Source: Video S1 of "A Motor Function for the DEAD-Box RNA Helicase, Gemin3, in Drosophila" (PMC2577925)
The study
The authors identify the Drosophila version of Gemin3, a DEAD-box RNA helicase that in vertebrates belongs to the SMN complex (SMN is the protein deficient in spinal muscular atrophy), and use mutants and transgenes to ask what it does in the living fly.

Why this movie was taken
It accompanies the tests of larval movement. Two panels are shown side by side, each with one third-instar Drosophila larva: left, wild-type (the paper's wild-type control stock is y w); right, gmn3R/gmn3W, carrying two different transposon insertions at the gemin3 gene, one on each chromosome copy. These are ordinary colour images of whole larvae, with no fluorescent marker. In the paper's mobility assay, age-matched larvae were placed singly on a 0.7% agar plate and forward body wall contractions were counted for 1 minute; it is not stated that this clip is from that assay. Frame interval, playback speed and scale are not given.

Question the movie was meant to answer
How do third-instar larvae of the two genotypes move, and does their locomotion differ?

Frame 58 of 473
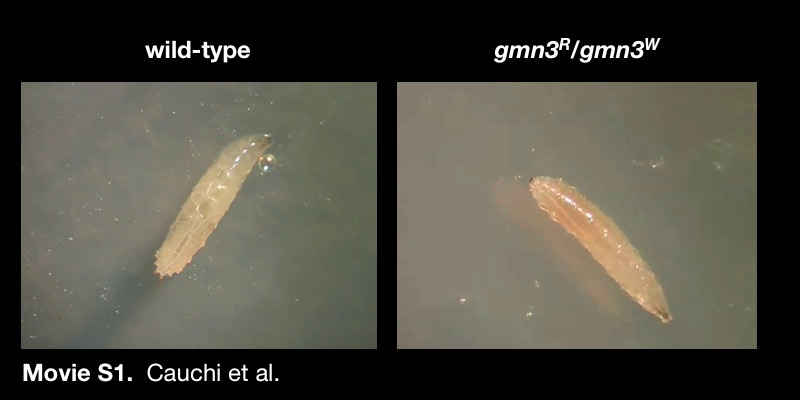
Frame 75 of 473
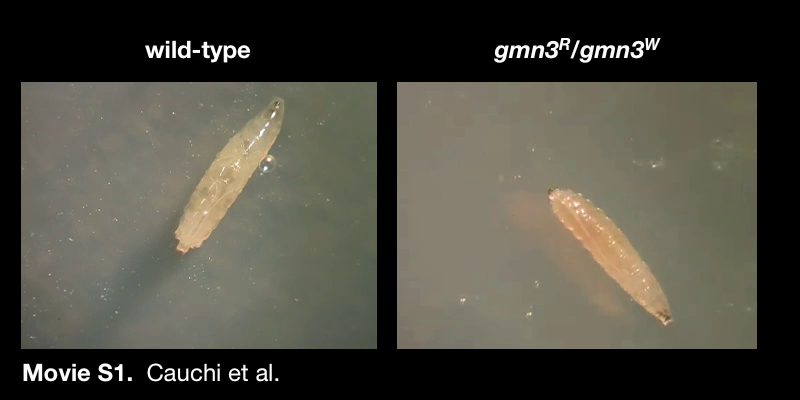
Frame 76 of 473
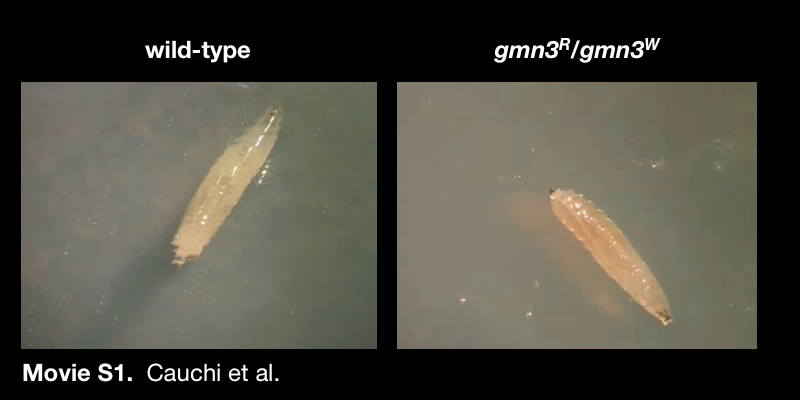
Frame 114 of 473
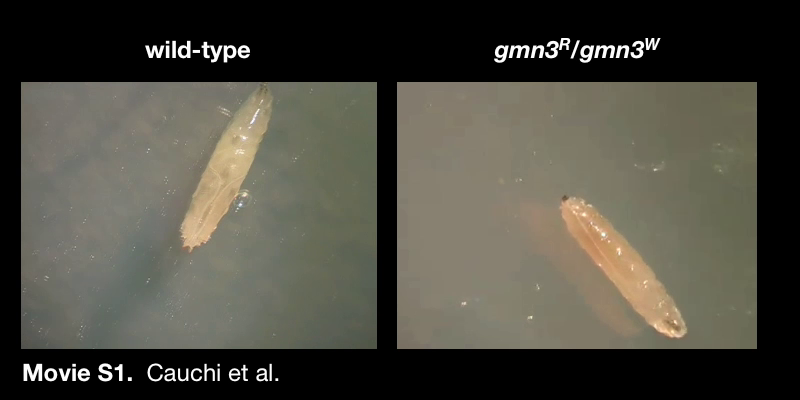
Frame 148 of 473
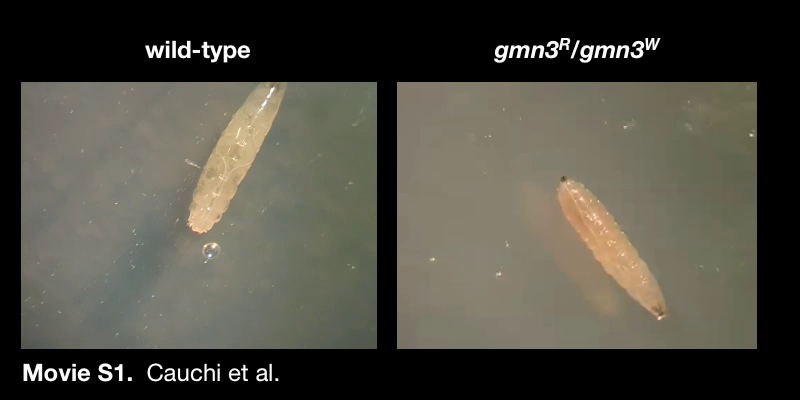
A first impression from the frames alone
Head and tail advance separately in the mutant, so the body lengthens and shortens each cycle. The mutant's head thrusts while its tail stays nearly still. The tail is then drawn in some 10-30 frames later, so the body is long in frames 58, 122, 189, 256, 310 and 445 and short in frames 75, 148, 214, 270, 336 and 469. In most wild-type strides both ends advance almost together at nearly constant length. Simultaneous head and tail movement (the piston phase) is the usual description of Drosophila crawling. The order of events and the length change do not depend on playback speed. Loss of head-tail coupling could be a distinct defect, or a consequence of any slow crawl. The wild-type larva also separates its ends after its turn (frames 310-327).

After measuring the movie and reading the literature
Slow fly-larva mutant moves head first, tail later
In the one filmed Gemin3-mutant maggot the tail completed its step after the head in all seven crawling cycles, while both ends of the one normal maggot stepped almost together in 17 of 19; a gap of this kind is already known from slowly crawling normal maggots, and most of the mutant's extra time lies in a slower body wave.

The test that would settle the cause, normal larvae slowed to the mutant's pace, is not in this movie, and only one larva of each genotype is shown. What follows describes those two animals.

A fly larva crawls by sending a wave of contraction from tail to head. In brisk crawling the next tail step begins as the head lands, so both ends move together and length changes little. In this gemin3 mutant the tail's fastest movement follows the head's in 7 of 7 cycles, by 7-27 frames in a cycle of about 65, and length changes 10-16%. In the wild-type, 17 of 19 head steps have the tail within two frames; the two exceptions occur while it is bent or turning. The first reader's observation is therefore confirmed, with one correction. The tail often starts to creep when the head thrusts: at the first 10% of movement it is later in only 6 of 7 cycles, four of them within 5 frames.

The wave itself is intact and moves steadily forward. The head tip stays planted while the front of the body telescopes over it, in 6 of 6 cycles viewed, and lets go just before the thrust. From tail onset to head onset takes 53 frames against 22 in wild-type; from head onset to the next tail onset takes 13.1 against 1.4. So about three quarters of the extra time is a slower wave and a quarter is the gap that the reader noticed. The late tail step belongs to the next wave.

The source paper reports fewer contractions and sluggish movement, not this timing, in the text and Figures 4 and 5 examined. The nearest work, PMC10409504, describes a longer gap between head release and tail onset when normal larvae crawl slowly. I take the mutant's gap to be an example of it, at about 60%.

Three results count against this. In normal free crawling the gap varies more than the wave, while here the wave carries most of the slowing. The one slow wild-type stride, 39 frames, stayed coupled. Wild-type lag did not clearly rise with stride period. A gemin3-specific coupling defect remains possible, at about 20%; weakness or poor grip is another option. Unequal playback between the panels could explain the slower wave but not the order of events. The only other movie shows adult flight.

The useful next step is to measure wave and gap separately in mutant, rescued and speed-matched normal larvae.

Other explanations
1. A coupling defect specific to gemin3, beyond slowness. For: 7/7 cycles; points (a)-(c). Against: a wild-type uncouples at 2 of 19 steps, both at bends or turns; a long gap occurs in slow normal larvae; no speed-matched control. About 20%.
2. Weak muscle, poor anchoring or friction. For: slight backward slip of the head after some thrusts (about 314 and 449). Against: head tip stays anchored in 6/6 cycles before the thrust; steps of similar pixel size to wild-type, scale unknown. About 15%.
3. Artefact: stage motion, clipping or playback. Length needs no registration; clipping affects one cycle; different panel playback rates could fake the slower wave but not the order of events or the gap as a share of the cycle (about 20% v 6%). Under 5%.

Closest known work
PMC10409504 (opened) is nearest. Same: a longer interval between mouth-hook unhooking and tail onset in slow crawling, close to zero when fast; its authors argue head and tail can move separately. Differs: not gemin3; the wave varies less than the interwave, whereas here the wave is also much longer. Left as new: this timing in one gemin3 mutant.
PMC9199175 (opened): piston model, head and tail concurrent, length nearly constant; wild-type here fits.
PMC4345013 (opened): striding larvae lengthen and shorten rhythmically, so length oscillation alone is normal; not gemin3.
PMC3616270 (opened): newly hatched larvae often move head and thorax between waves.
PMC3156121 (opened): near-constant wave speed; pauses with head sweeps.
PMC3877121 (opened): Gemin motor roles; passages read give no crawling kinematics.
PMC8411537 and PMC11265794: opened, nothing closer. PMC9958210: search abstract only.

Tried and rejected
My own first split, that most extra time lies in gaps between waves, is withdrawn. I had counted the wait before the head thrust as rest; head close-ups show the front body still compressing then, and onset timing puts most of the extra time in the wave. First length traces missed the translucent wild-type head. First wild-type registration locked onto pixel noise. A hint that only the front half of the mutant wave is slow was dropped: wild-type mid-body tracking is too noisy. Small extra mutant head peaks at 333 and 457 were not counted as steps. Lag-period correlation in the mutant (r 0.71, n 6) is too few to use.

